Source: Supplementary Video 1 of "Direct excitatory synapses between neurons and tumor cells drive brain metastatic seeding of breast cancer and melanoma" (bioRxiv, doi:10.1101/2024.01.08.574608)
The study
The authors inject breast cancer or melanoma cells into mice, follow those that reach the brain by microscopy in the living animal, and ask whether neurons communicate with them and whether this matters for metastasis.

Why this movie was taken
It is part of the basic description of calcium in early brain metastases. After an opening title card, it shows Jimt-1 human breast cancer cells in the brain of a living mouse, filmed by two-photon microscopy through a cranial window after injection into the heart; the methods describe isoflurane anaesthesia. The tumour cells express TWITCH3A, a CFP/mVenus FRET calcium sensor. One image panel is shown in a dark purple to yellow colour scale; whether it shows one sensor channel or a combination is not stated. For the matching figure, the paper says injected TRITC dye in the blood vessels appears in the same channel, so vessels may also be bright. Clock probably min:s, reaching 11:13; frame interval not stated. Scale bar 20 µm.

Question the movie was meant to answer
Does the calcium signal in these tumour cells change over time, and if so, where and when?

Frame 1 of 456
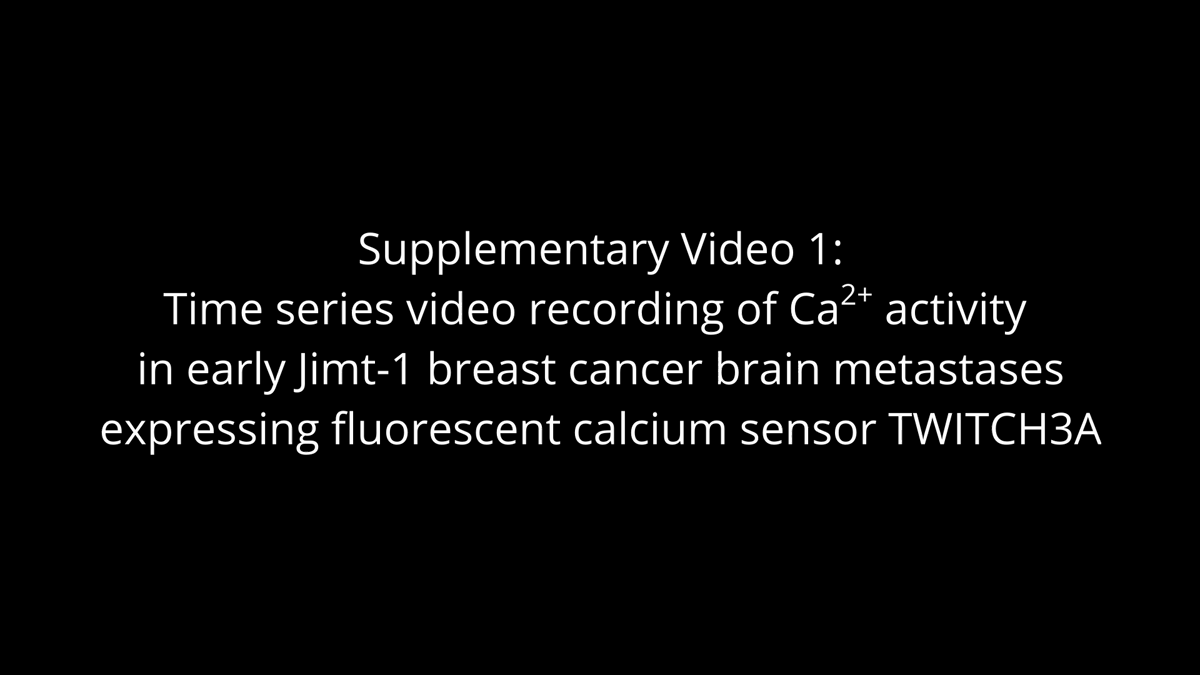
The system is a small group of human Jimt-1 breast cancer cells living among the neurons, glia and capillaries of a mouse brain. Cells injected into the heart reach the brain in arterial blood; in other brain-metastasis models they lodge in capillaries, cross the vessel wall and survive mostly against its outer surface. Like other cells, they should keep cytosolic calcium near 100 nM by pumping it into the endoplasmic reticulum and out across the plasma membrane. Opening store or surface channels, for instance after a transmitter, ATP or mechanical stimulus, lets calcium rise for seconds to minutes and can alter motility, secretion and gene expression.

TWITCH3A reports this through a troponin C-derived domain: bound calcium brings CFP and mVenus closer, so mVenus emission rises while CFP falls. A change in a single channel could therefore also come from movement or focus, and TRITC-filled vessels may shine without reporting calcium. Isoflurane probably dampens neuronal input, and fluctuations alone would not show that neurons cause them.

The cells' present state is still unknown: this frame is only the title card, naming early Jimt-1 metastases and the sensor, so it gives no evidence yet of resting or active calcium.

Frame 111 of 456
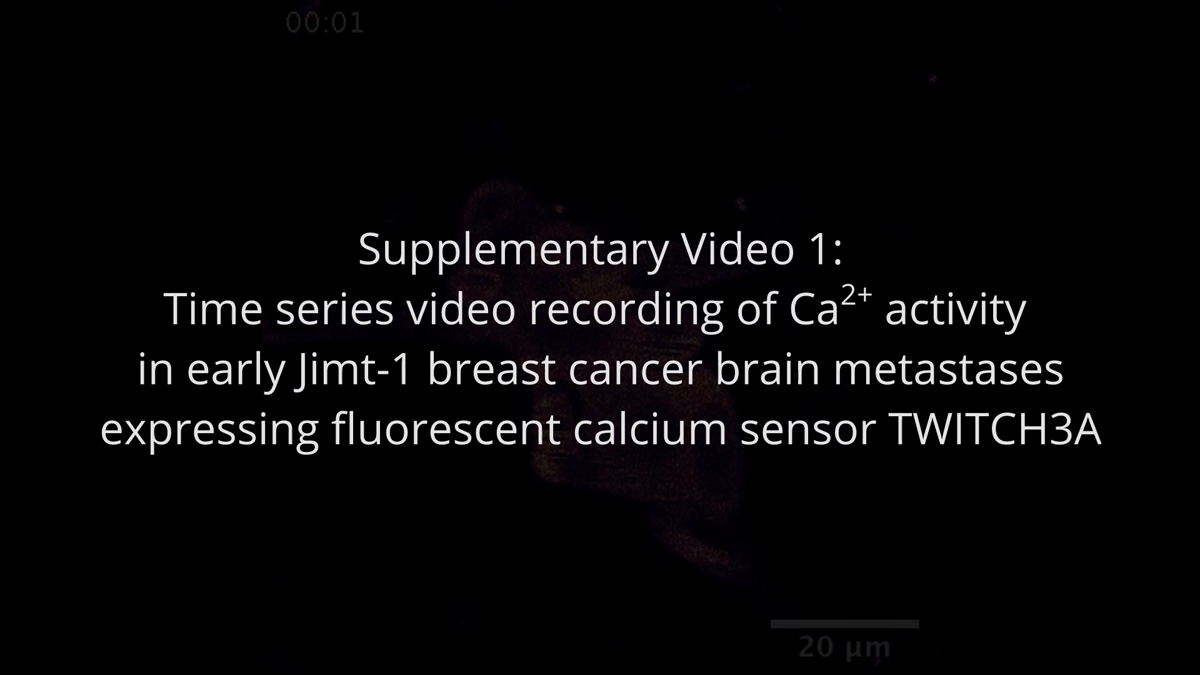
The Jimt-1 cells come into view as one compact colony, roughly 55–60 µm along its longest axis, which is room for several carcinoma cells pressed together rather than scattered singly through the tissue. Its lower end tapers into a narrow extension, which could be a tumour cell process or a cell stretched along a capillary, but could also be a stretch of TRITC-filled vessel. A rounded outline with a darker interior at the upper end may be a cell whose nucleus holds less sensor than its cytoplasm. Close packing would let neighbours share calcium signals through gap junctions or released ATP, as other epithelial tumour cells can, so it will matter whether later changes are confined to one cell or spread.

The clock reads only 00:01 and the image is still fading in beneath the title, so the rising brightness is not a calcium response, and the slightly brighter patches give no reliable baseline yet.

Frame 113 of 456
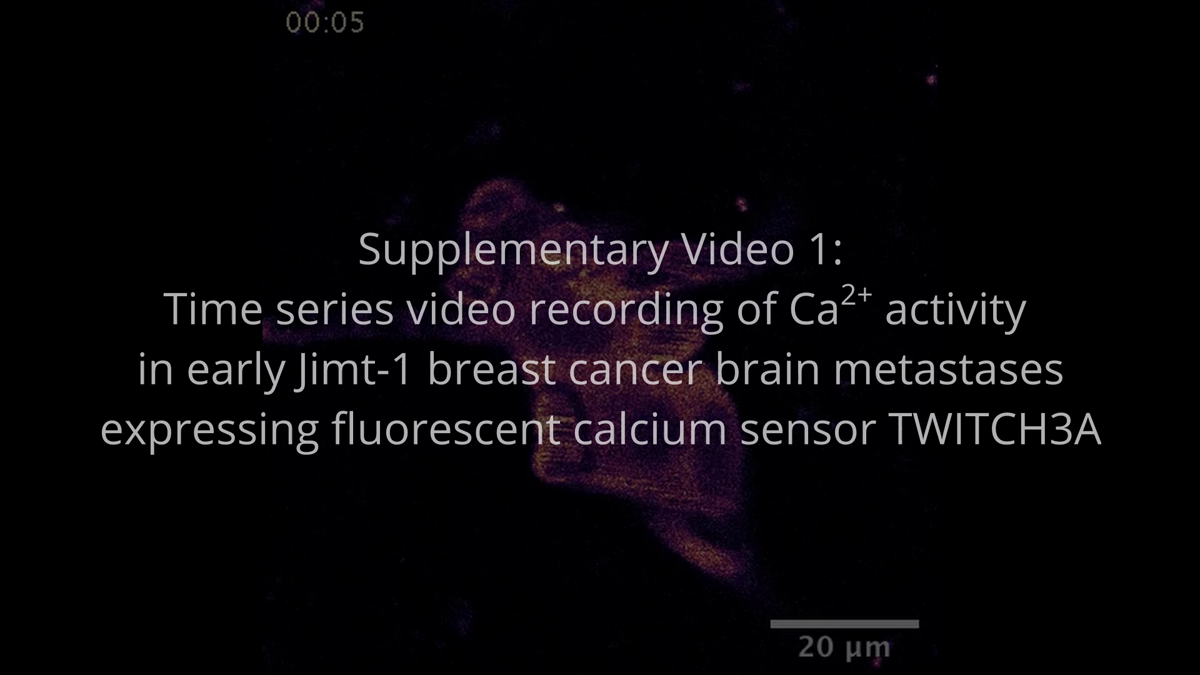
The tumour cells show no identifiable calcium response in these four seconds: signal rises together across the whole cluster as the image fades in, so there is still no usable baseline. The clearer view does refine the anatomy. A thin arm about 25 µm long runs sideways from the cluster and a second, pointed one leaves the opposite flank; these could be tumour cell processes or capillary branches.

Several parts, notably a rounded lobe at the cluster's lower edge and another on its flank, carry fine dark stripes that shift between frames. Red cells crossing a dye-filled vessel during scanning probably produce these, since they exclude TRITC, although pulsation or scanning noise remains possible. My earlier reading of the whole mass as one tumour colony was therefore too confident: tumour cells may lie against perfused vessels here, and flicker in the striped parts should not be counted as calcium activity.

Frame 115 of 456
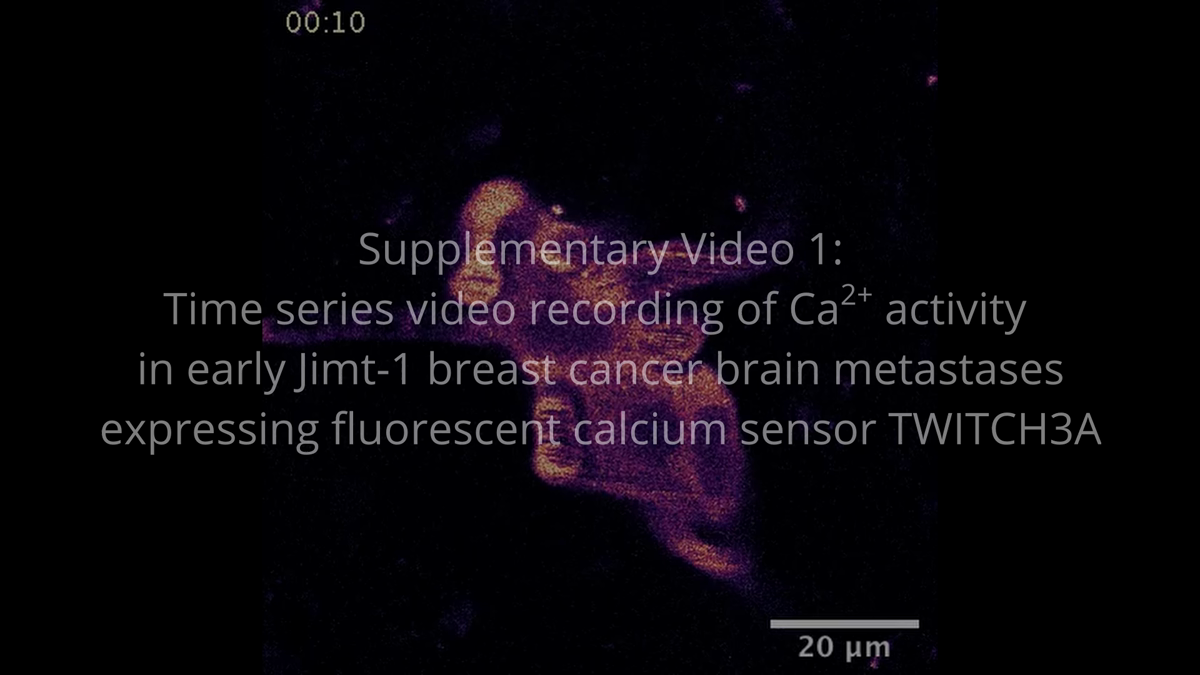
The blood next to the tumour cells, rather than their calcium, probably accounts for the clearest change so far. The rounded lobe at the cluster's upper end was a bright rim around a dark centre until 00:07; by 00:10 it has filled in and joins the striped lobe just below as one curved band, brightening more than the rest of the still fading-in cluster. A capillary loop would look like this if a blood cell that excludes TRITC moved on and dyed plasma took its place. A local calcium rise in a tumour cell or bleb, or a small focus shift, remains possible from one transition.

I earlier suggested that this dark centre was a nucleus, but a nucleus would be unlikely to fill within about three seconds. The broad, smoother body nearby keeps its dim ovals in place, so these are better candidates for tumour-cell nuclei with little sensor. That body shows no separate calcium response yet.

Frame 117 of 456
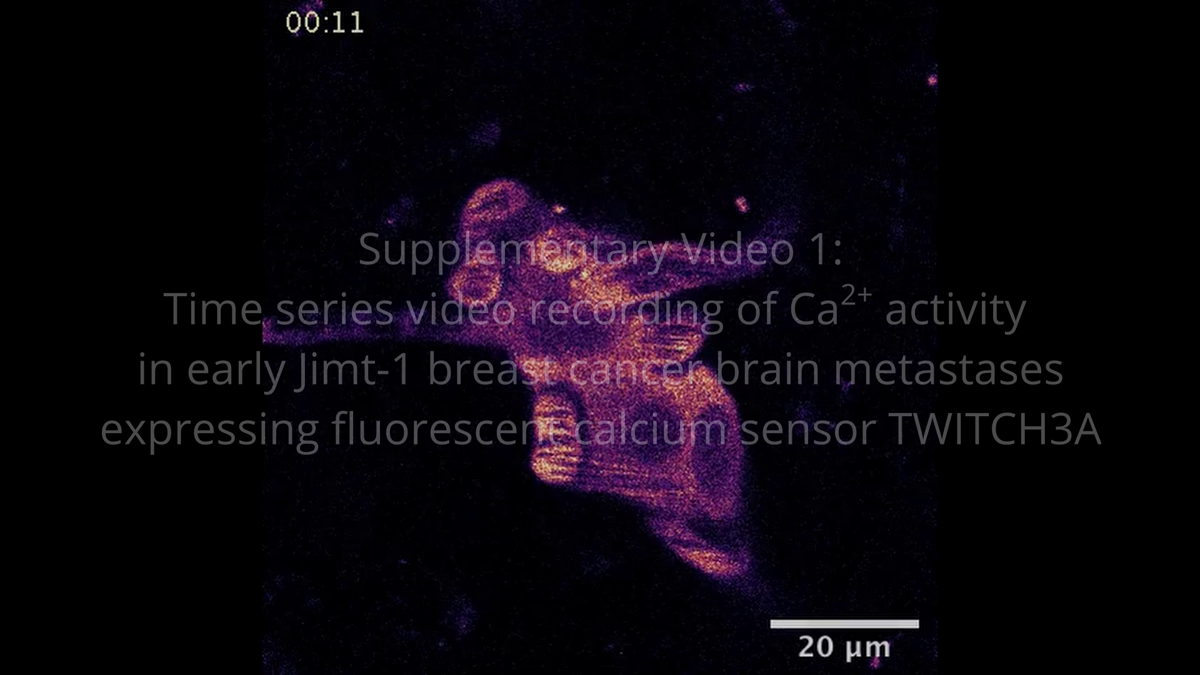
Blood flowing past the tumour cells remains the best explanation for the fast changes, and the upper loop now supports it. The curved band that had filled by 00:10 empties again within about a second: its upper lobe regains a dark centre, the link below it dims, and the lower lobe becomes a bright ring. Cytosolic calcium usually takes seconds to fall, and related Twitch sensors themselves decay over about 0.5–2.8 s (PMC7555812), so such brief filling fits dyed plasma passing between blood cells better than a calcium spike, though one cycle is not proof. The striped lobe at the colony's lower edge is about 6 µm wide, a capillary's calibre, and similar streaks continue from it beneath the broad body, so a vessel probably runs there.

Two dim ovals in that body hold their places and are probably nuclei of neighbouring tumour cells: a rounder one about 8 µm across and a narrow one on the flank, about 4–5 by 12–13 µm. A third may lie above. These cells brighten only along with the continuing fade-in, showing no separate calcium response.

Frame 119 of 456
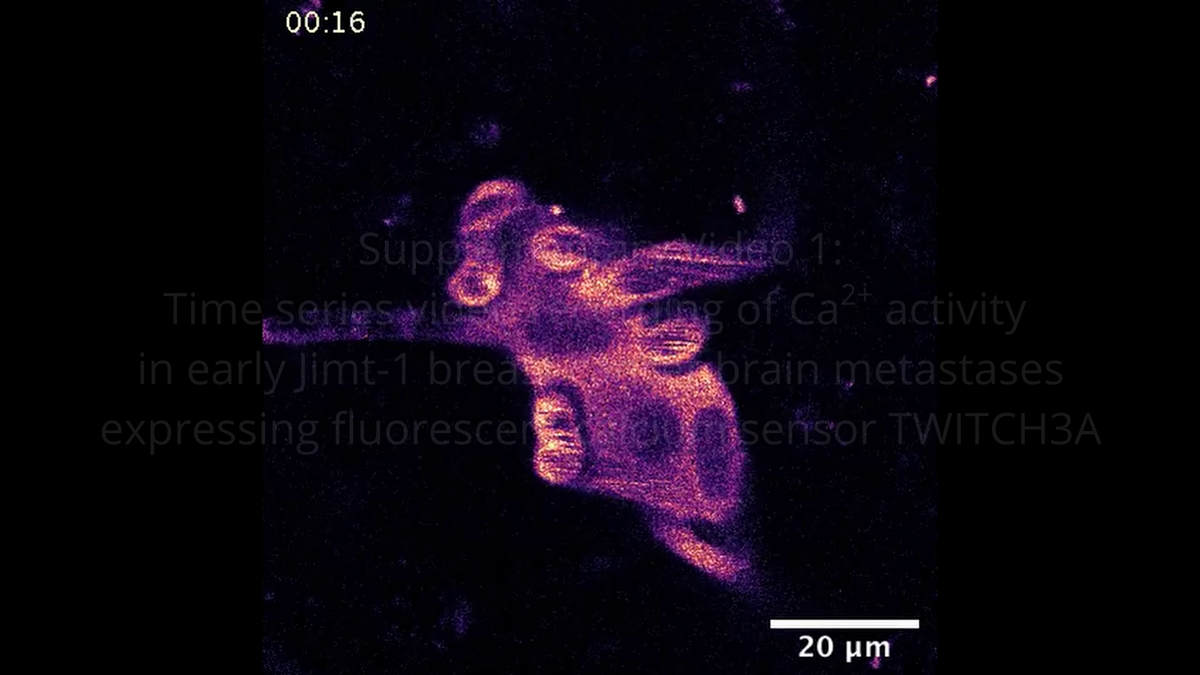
The tumour cells appear to be wrapped closely around perfused capillaries, with no separate calcium response yet. A thin unlabelled gap curves between the striped lobe at the colony's lower edge and the broad tumour body, and a similar crescent lies beneath the striped lobe on the opposite flank. Endothelium and its basement membrane, which carry neither dye nor sensor, probably fill these gaps. Such perivascular growth is common in early brain metastases, where the vessel wall gives survival signals and the blood brings oxygen.

Blood probably keeps moving: stripes change in both lobes, and a small rounded profile above the colony's centre goes from mostly filled to striped to a ring within about five seconds, as a vessel with passing cells might.

A third dim oval now stands out in the upper body, so at least three tumour cells are probably present. Their cytoplasm brightens together as the fade-in nears its end, along with the scale bar, so this is not a shared calcium rise.

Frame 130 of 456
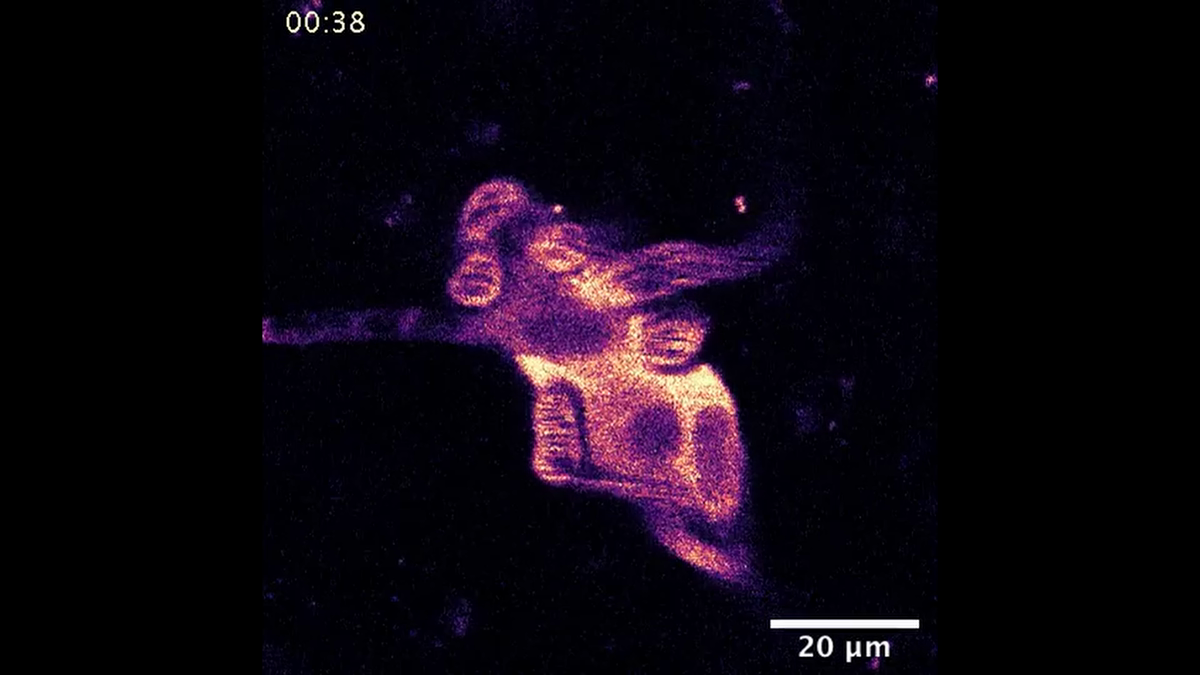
The tumour cells now raise their cytosolic calcium, the first credible response here. With the fade-in over, the colony holds a steady baseline from 00:20 to 00:31. By 00:33 the cell that owns the elongated nucleus on the flank brightens by about 60% in one sampling step, together with the outer end of a cytoplasmic arch over its round-nucleus neighbour; the arch may be this cell's or another's. By 00:35 the rise reaches the arch's inner end, beside the striped lobe, and by 00:38 the round-nucleus cell, which had stayed dim, has brightened too. The upper cell around the horizontal oval nucleus also brightens over these seconds, but more weakly and mainly on its side toward the arch. The vessels only flicker.

Nuclei and vessel gaps keep their places, which argues against a focus shift, though an unspecified channel cannot prove a FRET change. The rise, within about two seconds per cell, would suit release from the endoplasmic reticulum or entry through surface channels. The few-second delays could mean IP3 or calcium passing through gap junctions, released ATP, or slower response to a shared stimulus; nothing here identifies a neuronal trigger.

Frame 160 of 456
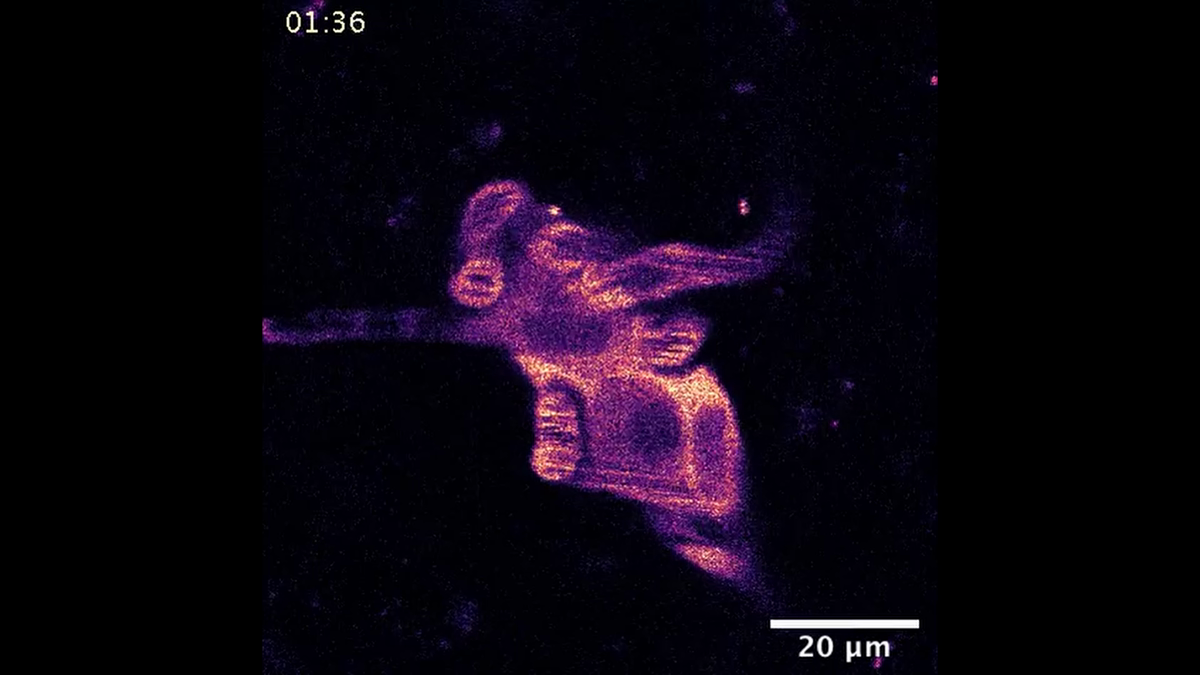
The tumour cells clear their calcium on separate schedules, and the flank cell has not yet begun. The round-nucleus cell peaks at about 00:50, dips by 01:10, rises briefly again by 01:18 and then falls within seconds, so that by 01:27 it is near rest and its rounded border stands out. The upper cell's weaker rise, about a third above rest over its nucleus, fades over the same time. The flank cell holds its plateau for the full minute since 00:33 and is still almost at full height at 01:36. The outer arch, by contrast, drops abruptly at 01:32 while the flank cell does not, so the arch may not belong to that cell.

Vessel walls and nuclei keep their places and general brightness, so bleaching or a focus shift explains this poorly. Pumps returning calcium to the endoplasmic reticulum and out of the cell probably drive the fall in the recovering cells, while the flank cell's plateau, far longer than Twitch unbinding, suggests continued entry, perhaps store-operated, or repeated release. The different decays show that the neighbours do not share one freely equilibrating calcium pool, although limited gap-junction signalling or a common stimulus remains possible.

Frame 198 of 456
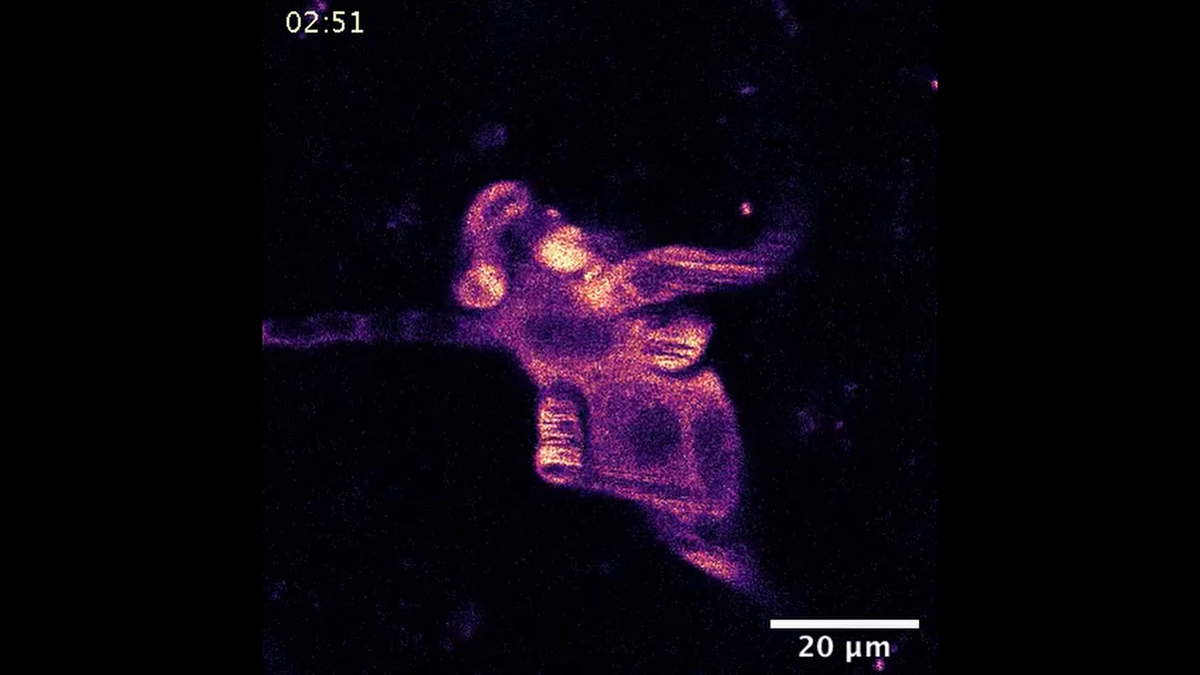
The flank tumour cell finally clears its calcium, and the colony goes quiet. Its cytoplasm is still bright at 01:45, passes half-height at 01:52 and is near rest by 02:00–02:15, where it stays through 02:51. The arch recovers briefly at 01:39–01:42, then falls to near rest by 01:56, a few seconds ahead of the flank cell. Pumping has evidently overtaken release or entry, ending a response that lasted about 80 seconds at half height. The flank cell's nuclear region darkens too, as expected if calcium equilibrates through nuclear pores, although cytoplasm above or below could contribute.

The brightest flashes are probably blood. The small round profile above the colony fills at 01:39, 02:01 and 02:51, while the base of the adjoining arm brightens with it; dyed plasma arriving between red cells in one winding capillary would do this. The long, thin arm on the opposite side behaves differently: its dark stretches and faint bright pockets have stayed in the same places for minutes, unlike the ever-changing stripes elsewhere. It is probably a stalled capillary holding packed, nearly motionless blood cells, a condition seen when Jimt-1 cells occlude brain microvessels (PMC11534324), though no blocking cell is visible here.

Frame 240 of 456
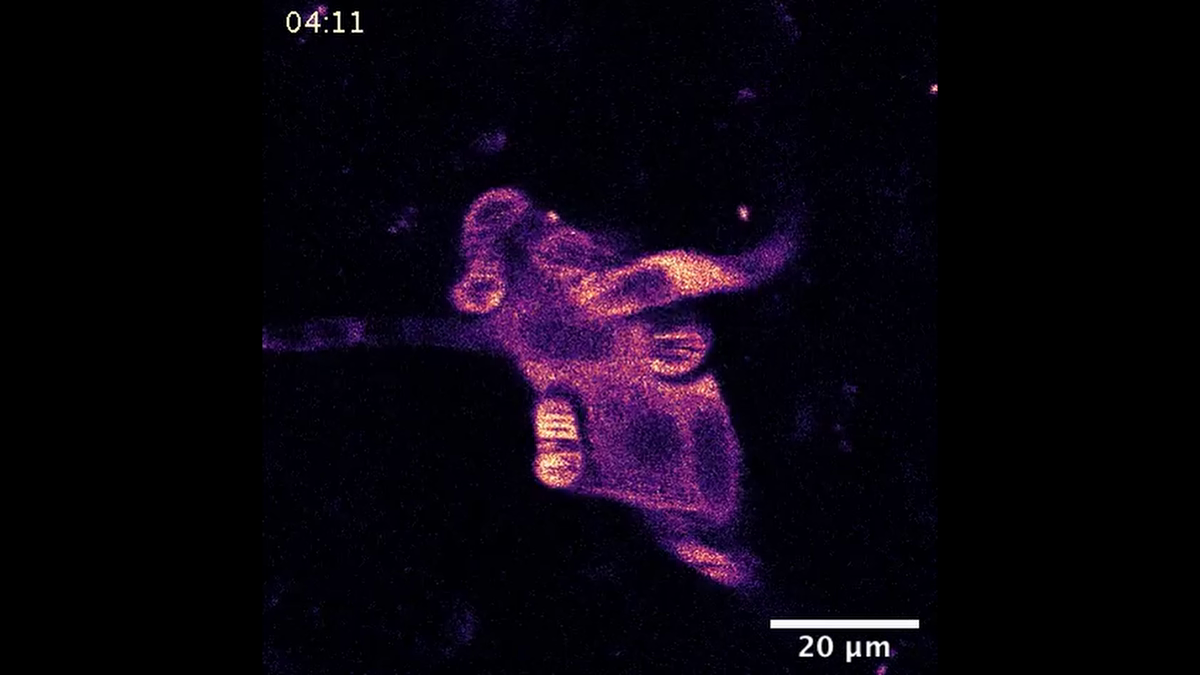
The three tumour cells in the broad body stay at rest, so the earlier response was a single event rather than the start of a regular rhythm. Their cytoplasm shows no lasting rise from 02:51 to 04:11, about two minutes after the flank cell recovered, which suggests that release and entry are again matched by pumping.

The new change is in the arm above them. Moving stripes, probably red cells, run through it at 03:58, but by 04:11 a smooth bright sleeve surrounds a dark oval and fills the stretch beyond it. That oval was faintly visible in the same place in several earlier frames, so it may be the nucleus of a fourth tumour cell hugging the vessel, now raising its calcium. My reading of this arm as simply a capillary may therefore be incomplete. Dyed plasma in a gap between blood cells remains a serious alternative, because the striped lobe also brightens, with broader bands. Persistence beyond a few seconds would favour calcium.

